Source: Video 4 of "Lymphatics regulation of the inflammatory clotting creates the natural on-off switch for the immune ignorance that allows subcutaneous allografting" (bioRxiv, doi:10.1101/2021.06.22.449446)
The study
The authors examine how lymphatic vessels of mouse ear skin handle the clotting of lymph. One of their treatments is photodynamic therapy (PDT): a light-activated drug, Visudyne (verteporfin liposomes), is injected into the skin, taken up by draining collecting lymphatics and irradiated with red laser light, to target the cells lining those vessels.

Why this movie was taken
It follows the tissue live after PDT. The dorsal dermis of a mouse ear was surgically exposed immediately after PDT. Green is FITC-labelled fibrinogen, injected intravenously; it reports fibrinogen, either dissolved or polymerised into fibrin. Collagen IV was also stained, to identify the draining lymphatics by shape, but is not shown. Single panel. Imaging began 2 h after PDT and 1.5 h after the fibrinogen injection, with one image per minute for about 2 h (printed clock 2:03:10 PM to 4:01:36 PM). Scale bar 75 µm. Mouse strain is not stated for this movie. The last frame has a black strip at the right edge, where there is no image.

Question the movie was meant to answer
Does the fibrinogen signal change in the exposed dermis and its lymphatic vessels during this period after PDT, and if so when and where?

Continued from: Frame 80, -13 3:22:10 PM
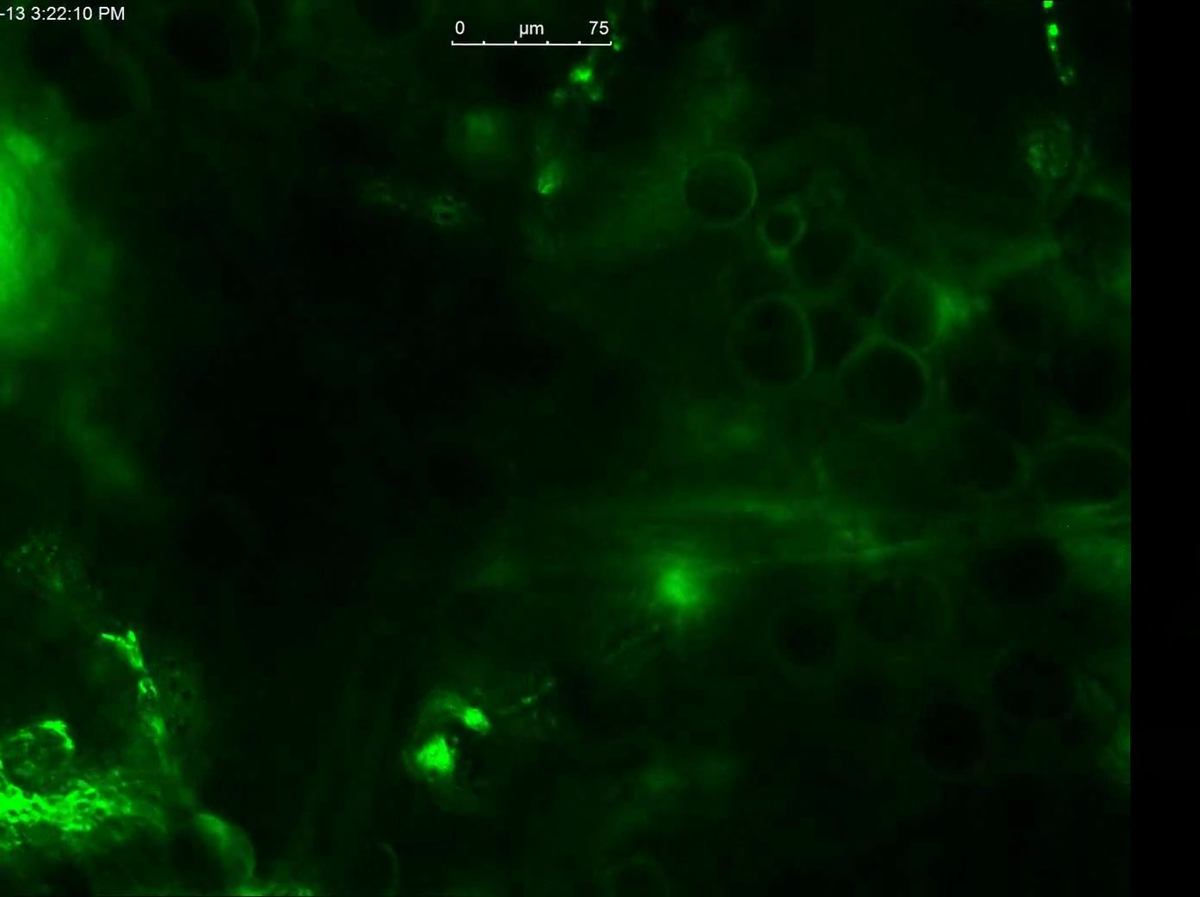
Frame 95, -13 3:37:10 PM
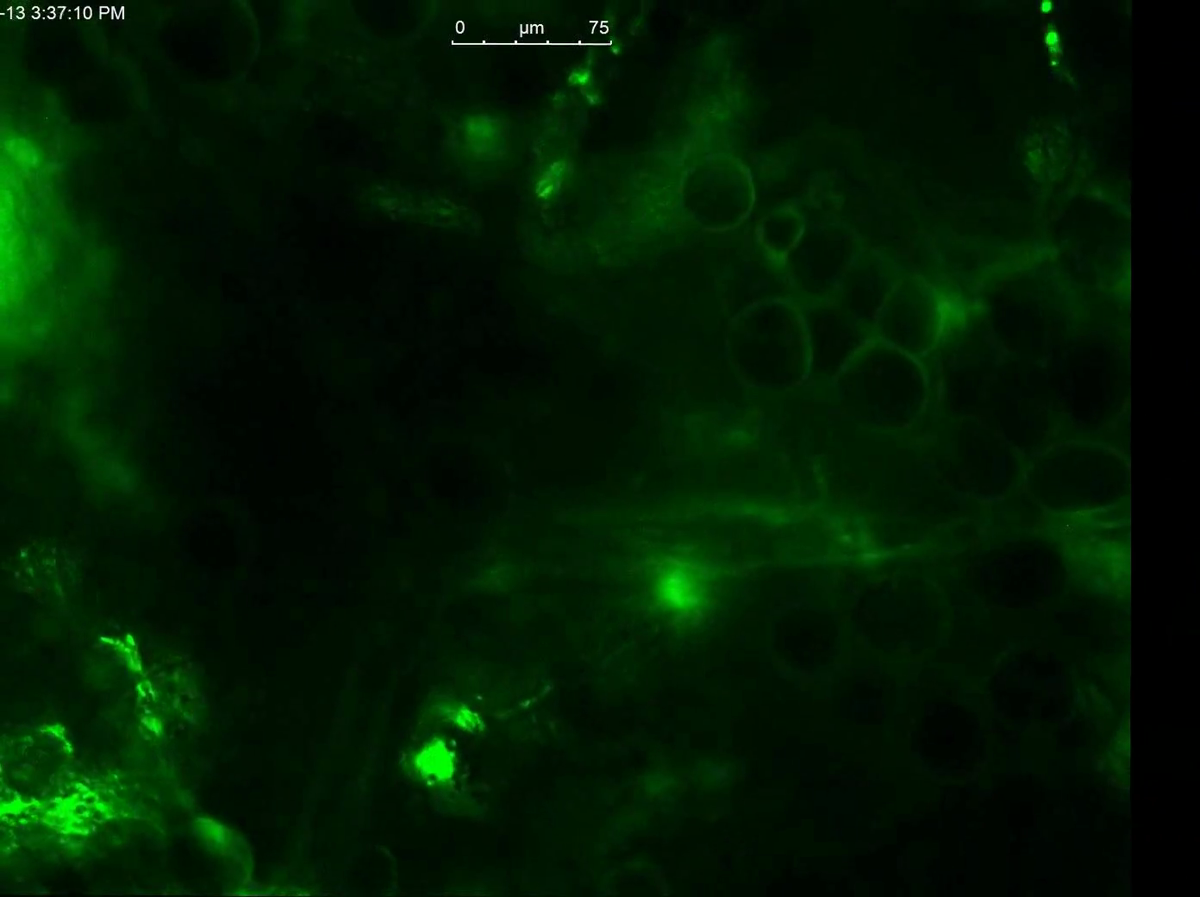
The dermis has reached a near-plateau in fibrinogen: fat-cell rims and center-right streaks hardly change over 15 minutes, so tracer supply and removal are probably close to balance, or the blood pool is running down. The upper curved band strengthens again, but it has faded and recovered before, so focus could explain it.

Local bodies account for most of the remaining change. In the lower dermis, one focus of the pair grows gradually into a compact mass about 20 µm across with small dark vacuoles at its edge, while the other holds its brightness. That suits a macrophage or other leukocyte taking up label, though local clot growth is possible. Near the top left, label fills the space between two granular bodies some 30 µm apart, which become one streak about 50 µm long; both bodies keep their place, so this is not a crawling cell. A soft, rounded body above it gains about 30%. Label is therefore still collecting at scattered sites after general leakage has levelled off.

The forked strand stays anchored beside a now clearer granular patch, possibly an adjoining cell, while the lower-left mesh keeps its general place. No collector is recognizably filled.

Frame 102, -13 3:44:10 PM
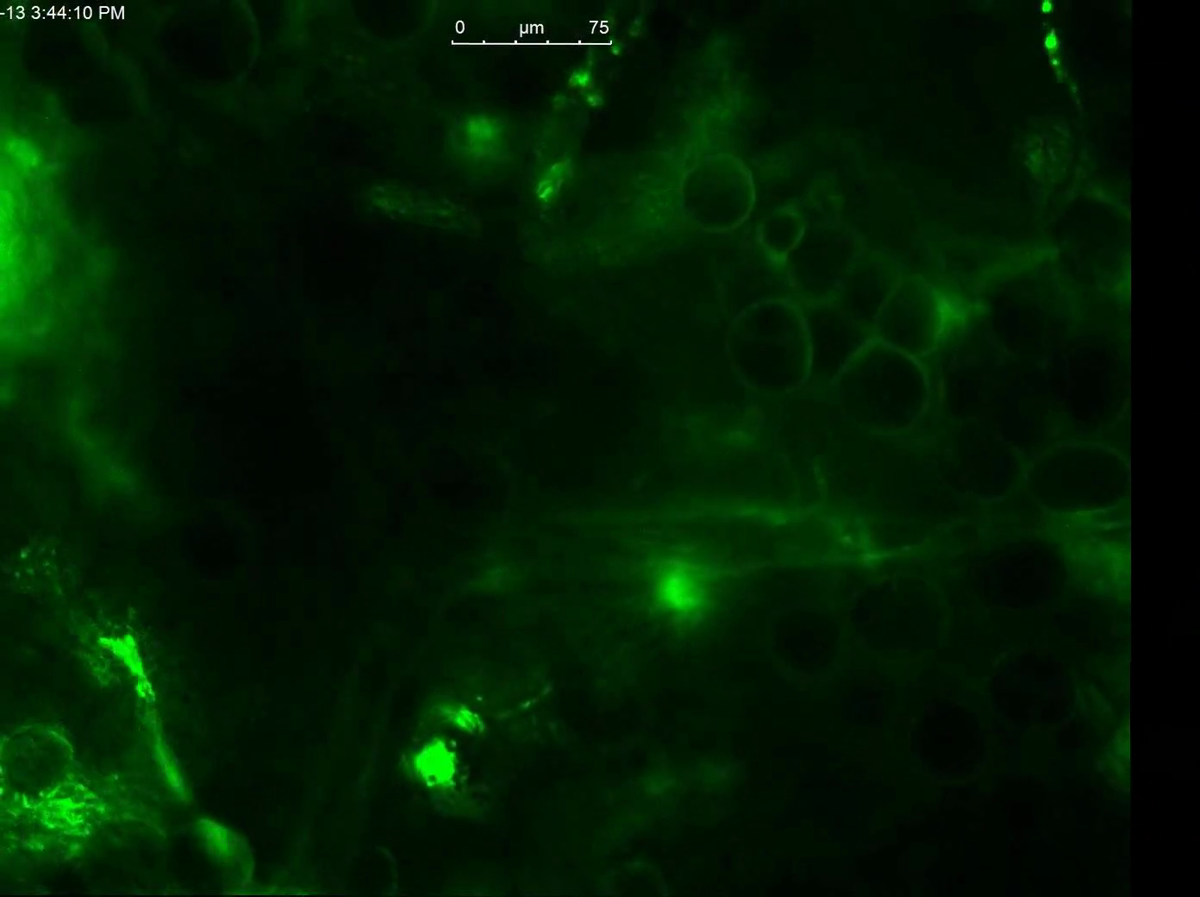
The dermis is changing mainly along one line at the lower left, where labelled material appears to redistribute on a lasting track. The granular patch beside the forked strand fades by about 3:41, and by 3:42 a granular fringe surrounds the fork's upper end. That could be one cell crossing the strand, or two cells at slightly different depths.

Below it, label brightens at the far end by 3:43, and by 3:44 a smooth segment about 50 µm long links the fork to the rounded body beneath. The lower segment seen around 3:07 lay on this same line, so a matrix fibre or small vessel probably persists there. The smooth texture and the one-to-two-minute appearance suit a cell process or labelled fluid entering a narrow channel; fibrin polymerising, or a depth change, remains possible. No paired walls identify a collector.

The adjacent mesh dims, exposing a rim about 35 µm across, probably around a fat cell. Elsewhere the plateau holds, with no recognizable lymphatic clot.

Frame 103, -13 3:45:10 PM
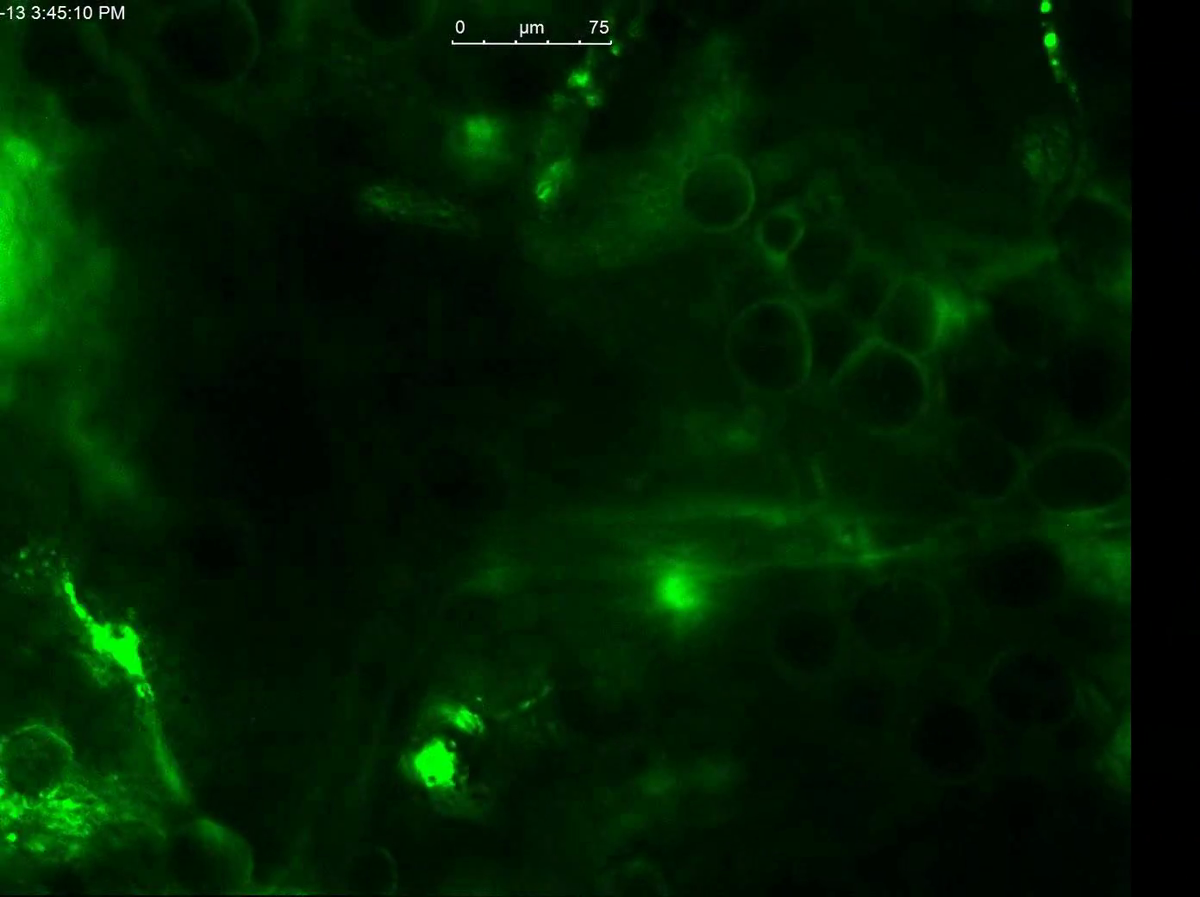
The labelled material at the lower left is concentrating and lengthening along its track. In one minute the forked end of the strand fills into a solid body about 25 µm across, and a thin, beaded arm about 30 µm long joins it to the granules farther up. A faint granular trail already lay along that path, so the arm follows an existing route. The arm's signal doubles, whereas the rest of the dermis brightens together by less than a tenth, which is probably an illumination change. The smooth segment below dims slightly against that rise, far too little to have supplied the arm.

An arm appearing at 30 µm per minute is faster than most leukocytes crawl; neutrophils in infected mouse skin averaged about 8 µm/min (PMC2645696). Rapid extension of a cell process, labelled fluid entering a narrow channel, or fibrin polymerising on a fibre would fit better. The beads and ragged edge suit a granule-filled cell or patchy fibrin more than smooth fluid. Neighbouring structures keep their outlines and places, making a general focus shift unlikely. No collector is recognizable.

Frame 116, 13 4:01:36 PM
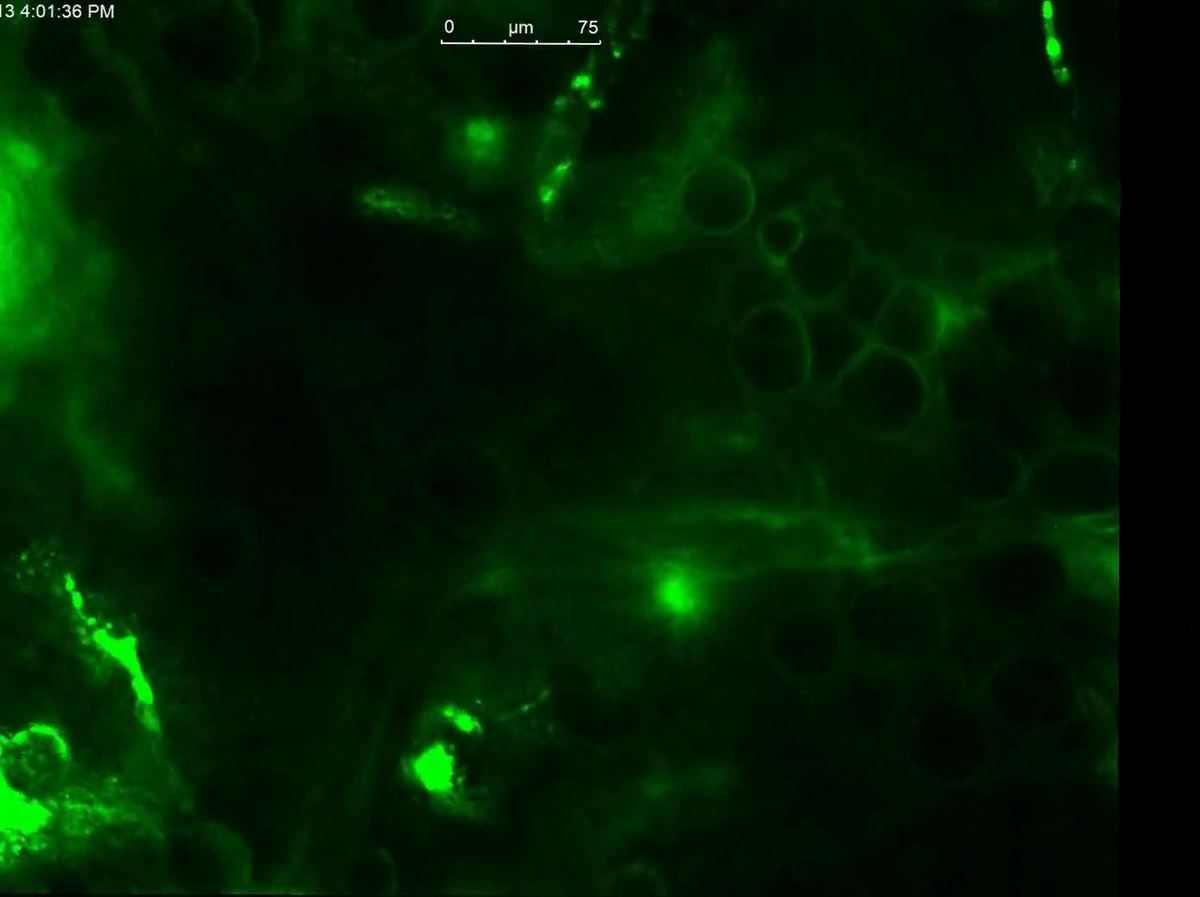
The dermis ends the movie with label concentrating at local sites while its overall fibrinogen level stays flat. At the lower left a dense mass builds beside the ring from about 3:47 and spreads to roughly 30 by 23 µm at the tissue edge. The ring's rim thickens and granules return across its interior, so labelled cells, probably macrophages, may be gathering around or over a fat cell. Local fibrin is also possible. The top-left streak, the rounded body above it and the beads at the upper right also gain, so the build-up is not confined to one place.

On the track, the arm that shot out at 3:45 breaks into beads by about 3:47, then stays put. The filled fork keeps its shape for 16 minutes and its bright part extends downward, ending as a nearly continuous strand about 80 µm long. A lasting deposit, such as fibrin on a fibre or in a small vessel, would do this, as would a stalled or fragmenting cell process; flowing fluid would not. The smooth segment dims, recovers and has nearly vanished by 4:01.

Fat-cell rims and center-right streaks hold steady, consistent with balanced leakage and clearance. The faint paired lines keep a dimmer gap. No recognizable collector filled, but without collagen IV one could be missed.

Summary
Mouse ear dermis receives fibrinogen that leaks from blood vessels, and lymphatics drain it; thrombin can convert it to fibrin. At 2:03 little tracer was detectable between the cells. A faint haze spread by 2:26, mostly after 2:20. The matrix then brightened steadily: tracer outlined rounded profiles, probably fat cells, and center-right streaks, and both roughly tripled between 2:43 and 3:20. The rise then stopped, probably because leakage and clearance came close to balance or the blood tracer ran down.

Local change continued. At the lower left, a compact bright body moved about 60 µm along a line between 2:34 and 2:37. Nets, granules and masses followed, some dispersing and re-forming, as moving labelled cells might. A forked strand formed on the same line by 3:07, filled and extended within a minute at 3:45, and lasted to the end. A vacuolated body in the lower dermis was reshaped from 3:13 and compact by 3:37. A body beside the center-right streaks and others near the top kept gaining after 3:20. Neither fibrin nor cell uptake is proven.

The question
Partly answered. Fibrinogen signal clearly increases in the exposed dermis: compare 2:03, 2:26, 2:55 and 3:20, then the near-plateau to 4:01. Focus changes affect single structures, but the sustained rise across many of them is too consistent to be focus alone. The lower-left edge gains strongly but unevenly from about 2:45, with a late rise after 3:47.

For lymphatics the movie gives no clear answer. No recognizable collector fills with a bright clot. The best vessel candidates are the lower-left track and a pair of faint lines about 20 µm apart, seen from about 2:48, leading toward the center-right streaks. Along that pair, label favours the edges over the gap, as wall deposition would, but nerve or matrix fibres could look alike without collagen IV. In earlier work drainage failed only 6 to 9 h after PDT, though lymphatic cells were dying by 1.5 h (PMC3978193), so an open collector here would not be surprising. Without an untreated comparison, PDT cannot be separated from surgery, which itself damages vessels and makes them leak (PMC3581585).

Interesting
1. Granular, vacuolated bodies change shape over minutes (lower dermis, 3:13 to 3:37). They may be macrophages or other leukocytes taking up fibrinogen, which would clear leaked protein; small clots holding red cells could show similar gaps. Moderately confident that they are cells, less so about uptake. Test: image with a macrophage reporter and an unrelated labelled protein, with z-stacks, and an untraced ear for autofluorescence.

2. The lower-left track is used repeatedly: label advances along it at 2:34 to 2:37, and an arm about 30 µm long appears at 3:45, both faster than the roughly 8 µm/min of neutrophils in infected skin (PMC2645696). The result then stays fixed for 16 minutes. This could be fibrin in a small vessel or on a fibre, a fragmenting cell process, or partly changing depth. Low confidence in any one. Test: co-stain for fibrin, collagen IV, endothelium and leukocytes, take z-stacks, and repeat with a thrombin inhibitor.

3. Local build-up continues while the fat-cell rims stay steady after 3:20, so local capture or clotting probably matters more than general leakage late on. Moderate confidence. Test: compare PDT, light-only and surgery-only ears, with a size-matched inert tracer alongside fibrinogen.

